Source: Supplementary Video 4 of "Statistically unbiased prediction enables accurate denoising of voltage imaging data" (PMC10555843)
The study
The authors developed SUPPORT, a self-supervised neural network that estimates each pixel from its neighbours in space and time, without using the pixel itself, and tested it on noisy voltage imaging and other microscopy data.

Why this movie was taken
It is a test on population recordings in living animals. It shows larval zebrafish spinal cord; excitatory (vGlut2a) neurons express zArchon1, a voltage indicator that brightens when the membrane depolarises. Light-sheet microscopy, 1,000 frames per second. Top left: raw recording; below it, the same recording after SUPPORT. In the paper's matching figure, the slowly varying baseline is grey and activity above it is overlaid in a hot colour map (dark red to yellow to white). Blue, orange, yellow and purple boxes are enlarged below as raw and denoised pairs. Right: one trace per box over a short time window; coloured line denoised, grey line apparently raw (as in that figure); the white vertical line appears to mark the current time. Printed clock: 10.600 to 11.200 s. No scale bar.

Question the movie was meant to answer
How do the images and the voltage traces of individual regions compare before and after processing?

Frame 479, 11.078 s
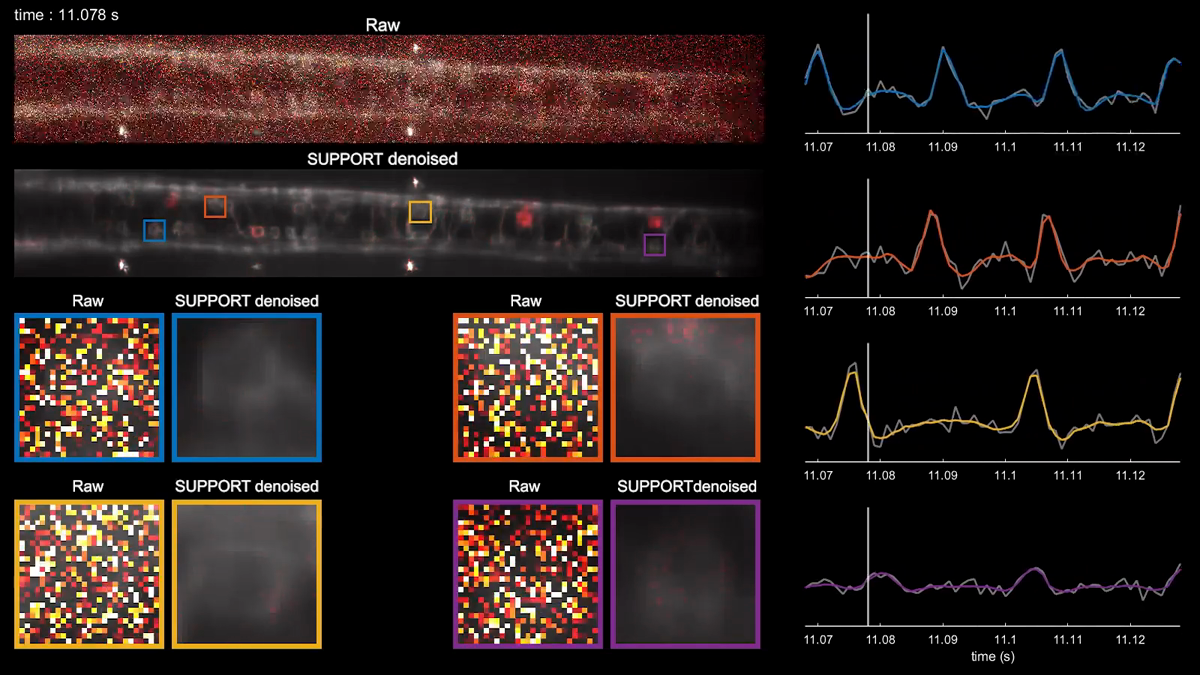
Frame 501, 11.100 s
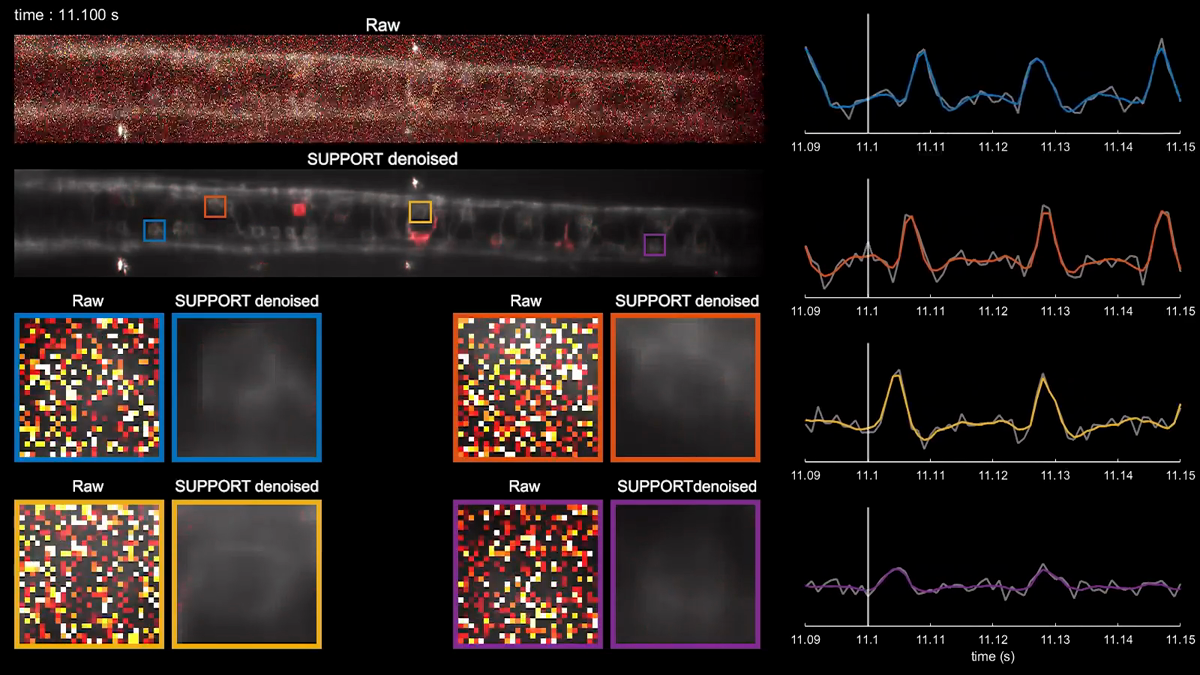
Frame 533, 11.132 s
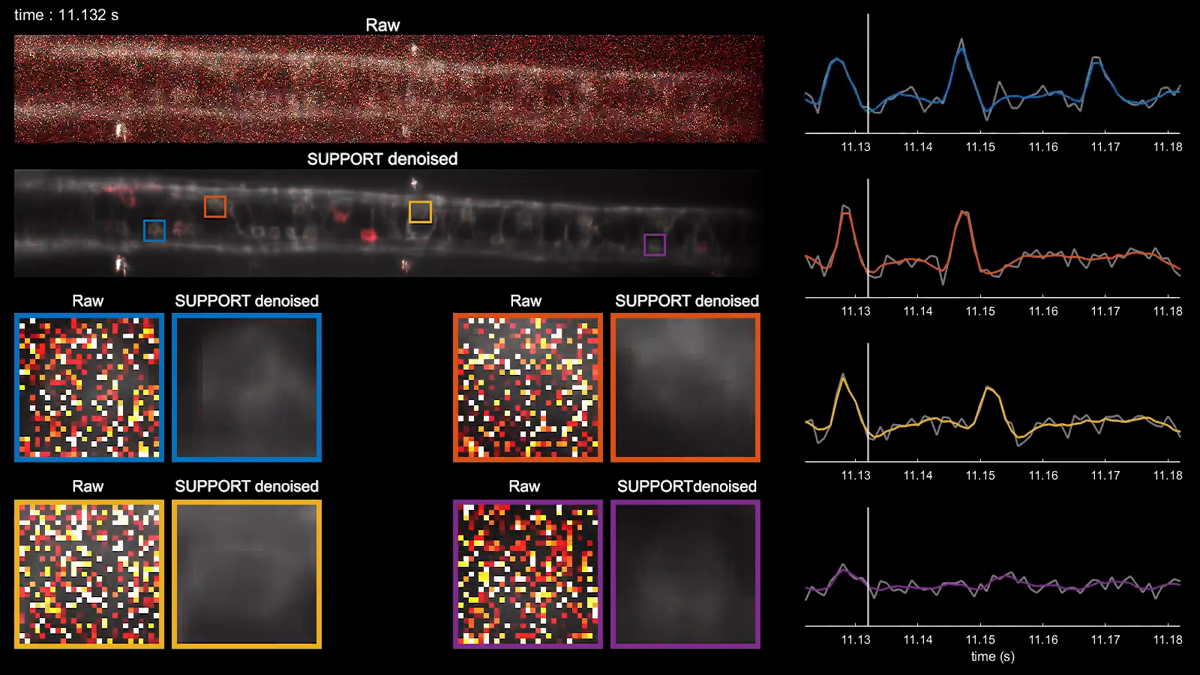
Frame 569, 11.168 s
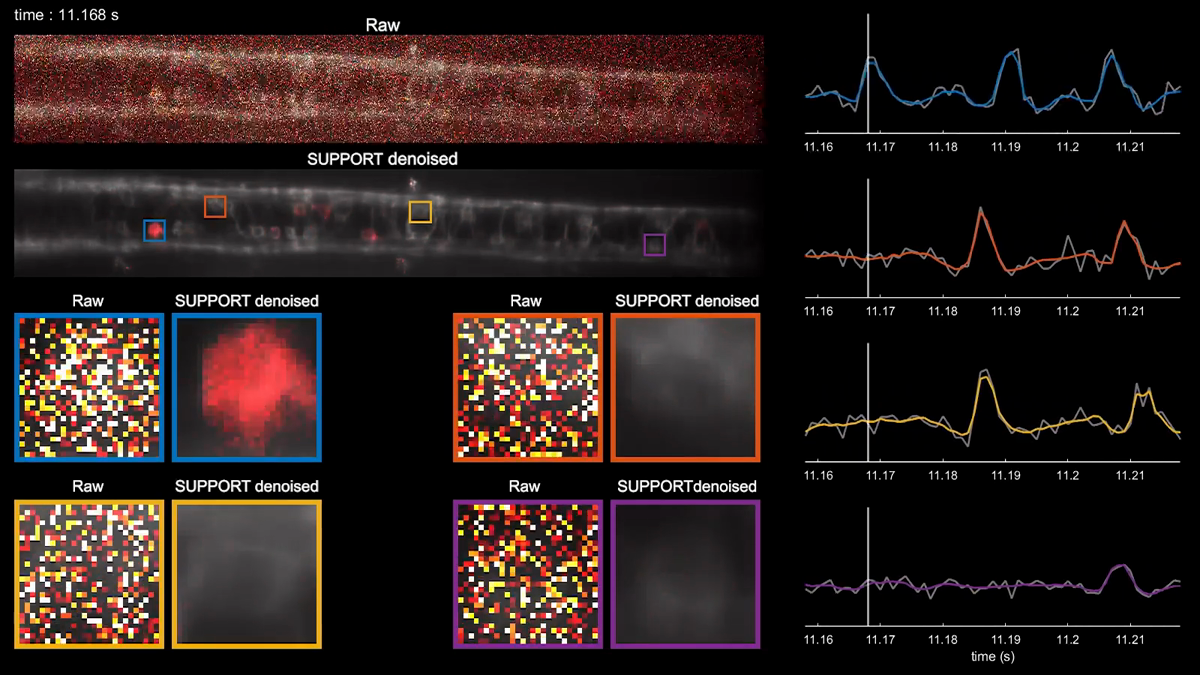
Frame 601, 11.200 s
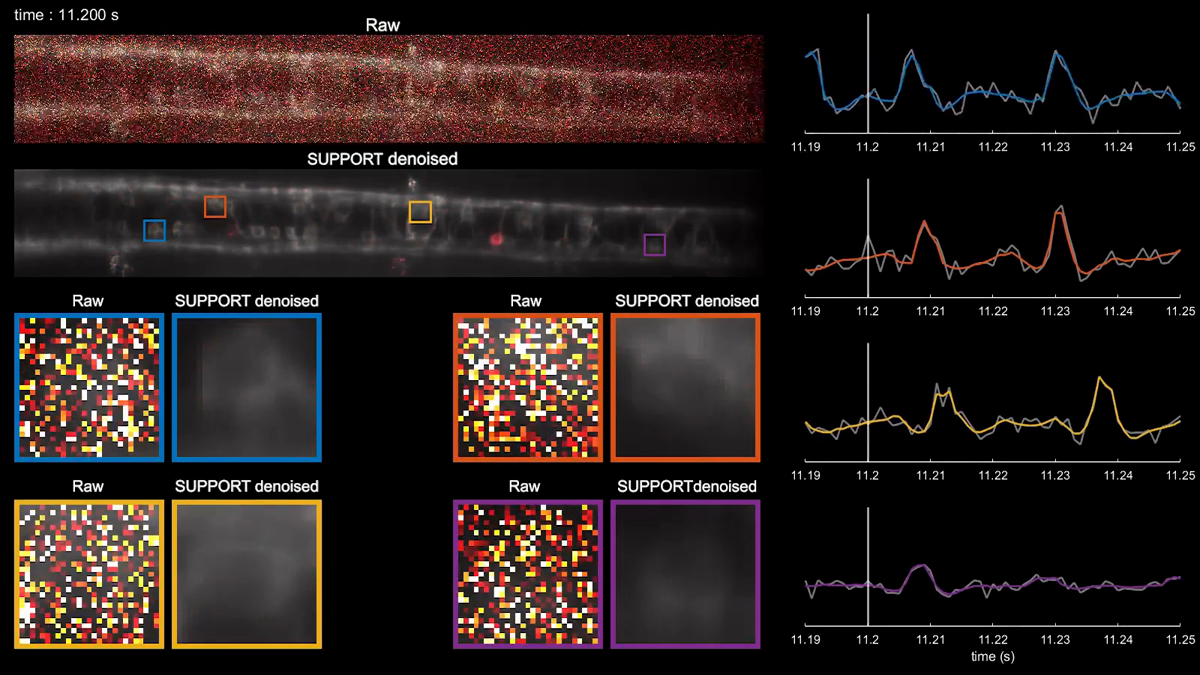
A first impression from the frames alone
Two neighbouring excitatory neurons stay time-locked while the lead passes from one to the other. Seen: the tailward neighbour fires just after blue near 11.092 s and about 2 ms after blue's 11.147 s spike. It then fires before blue at 11.164-11.166 s (blue lit at 11.168 s) and again at 11.188 s (blue peak 11.191 s). The summary count is 21 of blue's 26 spikes matched within 5 ms, against about 13 expected by chance. Inference: a one-way synapse should keep a fixed order, so mutual coupling (possibly electrical) or a common input with drifting thresholds fits better. The boxed cells farther apart are looser, so this may be a local functional pair inside a loosely timed network.

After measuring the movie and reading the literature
Two neighbouring spinal neurons fire loosely together
In one pair of neighbouring excitatory neurons in a young zebrafish spinal cord, 21 of one cell's 26 spikes came within five milliseconds of the other's, about 13 being expected by chance, with either cell going first; the match was loose, and 0.6 seconds cannot tell a special pair from the luckiest of many pairs.

Two things could not be tested from this movie: coupling itself, and repetition outside these 0.6 s. What is seen is one pair of cells.

The first reader's observation holds. Of the blue-box neuron's 26 spikes, 21 lie within 5 ms of one of the tailward neighbour's 29, against 12.5-13.7 expected under several nulls. The cited spikes occur in the stated order. Both signals are present in the raw panel, and the neighbour often flashes while blue is dark, so leaked light does not explain it.

The title is too strong. In the first 200 ms only four of six blue spikes match while the neighbour fires ten; the cited stretch, seven of seven, is the best. Five milliseconds is the most favourable window, and at 2-3 ms the excess is marginal. Within the window the lags are flat (SD 2.92 versus 2.89 ms). This is a loose phase preference, not millisecond locking.

The changing lead is not special: all but two of 153 pairs change order. Loosely coordinated near-periodic cells do this without mutual coupling.

Is this a local pair? For it: the excess ranks second of 153, and simulations driven by each cell's own history and the 18 other cells give 13.7 matches, not 21 (p=0.003 and 0.012). Population-wide drive, my first explanation, therefore accounts for little. Against it: a maximum this high arises in 12% of shifted populations; with slow rates preserved the pair is third, p=0.012 uncorrected; closeness does not predict coincidence (rho 0.10); lag does not correct the next interval; and blue shows no clear small depolarisation around six neighbour-alone spikes. The last two tests are weak.

I infer, at about even odds, a high-ranking pair picked out of many with slight shared drive. Input shared by a small subgroup is the next candidate, then weak coupling. The cause is untested.

The source paper uses the data to test denoising and plots traces without pair timing. Synchrony of neighbouring spinal motor neurons by voltage imaging, shared recruitment of glutamatergic neurons in swimming and electrical links between V2a neurons are known. The full 24,000-frame recording could test whether this pair exceeds its neighbours.

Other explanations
1. Input shared by this pair or a small subgroup, not by the whole population: about 30%. For: excess survives conditioning on 18 cells; ranks second of 153; flat lags suit slow common drive. Against: closeness does not predict coincidence (25 pairs <60 px mean z 0.90, versus 0.72 far; rho 0.10, p=0.22); matched intervals only weakly covary (rho 0.33, p=0.18).
2. Electrical or mutual coupling: about 15%. For: as above; two other near pairs rank high (c656-c691, yellow-c415). Against: no narrow lag peak; lag does not correct the next interval (p=0.10 and 0.42, n=22); no clear depolarisation in B around 6 N-alone spikes (peak 4.6 versus 1.9 in control, quiet SD 5.6, own spike 43 plot pixels). These tests have little power and do not exclude weak coupling.
3. Dominant one-way synapse: about 3%. Order alternates; a weak synapse is not excluded.
4. Light leak, denoising or repeated frames: about 2%. N fires alone, raw agrees, no repeated frames.

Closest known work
Nearest opened: PMC13157250: voltage imaging of neighbouring zebrafish spinal motor neurons, more synchronised at about 25 hpf, reduced or absent at 3 dpf. Same: neighbour synchrony by voltage imaging. Differs: motor neurons in embryos. Left as new: only a 5-ms spike count, with order, for one excitatory pair.
PMC13016137 (opened; review describing Boehm et al. 2022): zArchon light-sheet imaging of spinal glutamatergic neurons in fictive swimming; some cells oscillate with fixed phase, ventral putative V3 cells fire without phase locking. Same: preparation type and shared recruitment. Differs: no neighbour-pair spike timing in the passages read. The primary, PMC8989672, was not available.
PMC6744451 (opened): paired patch of larval V2a neurons; electrical, mixed and bidirectional electrical connections. Makes coupling plausible; cell identity here is unknown.
PMC9514842 (opened): mixed electrical-chemical synapses in larval cord.
PMC4882376 (abstract only): electrically coupled Golgi cells show millisecond-precise correlation in vivo; no such narrow peak here.

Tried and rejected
Population-wide drive as the main cause: my first choice, rejected after the simulation in a check. Left-right alternation: no clear side effect (mean z 0.74, 0.94 same side, 0.67 across). Strong common 20-ms volley: other cells' autocorrelation near flat. A first spikelet run used misaligned times (blue's average on its own spikes showed no spike) and was discarded and repeated in a check. A check failed for memory. N is sampled every 2 ms, so small lags are not resolved; beyond 1.5 ms N leads 8 and B leads 7 matched spikes.

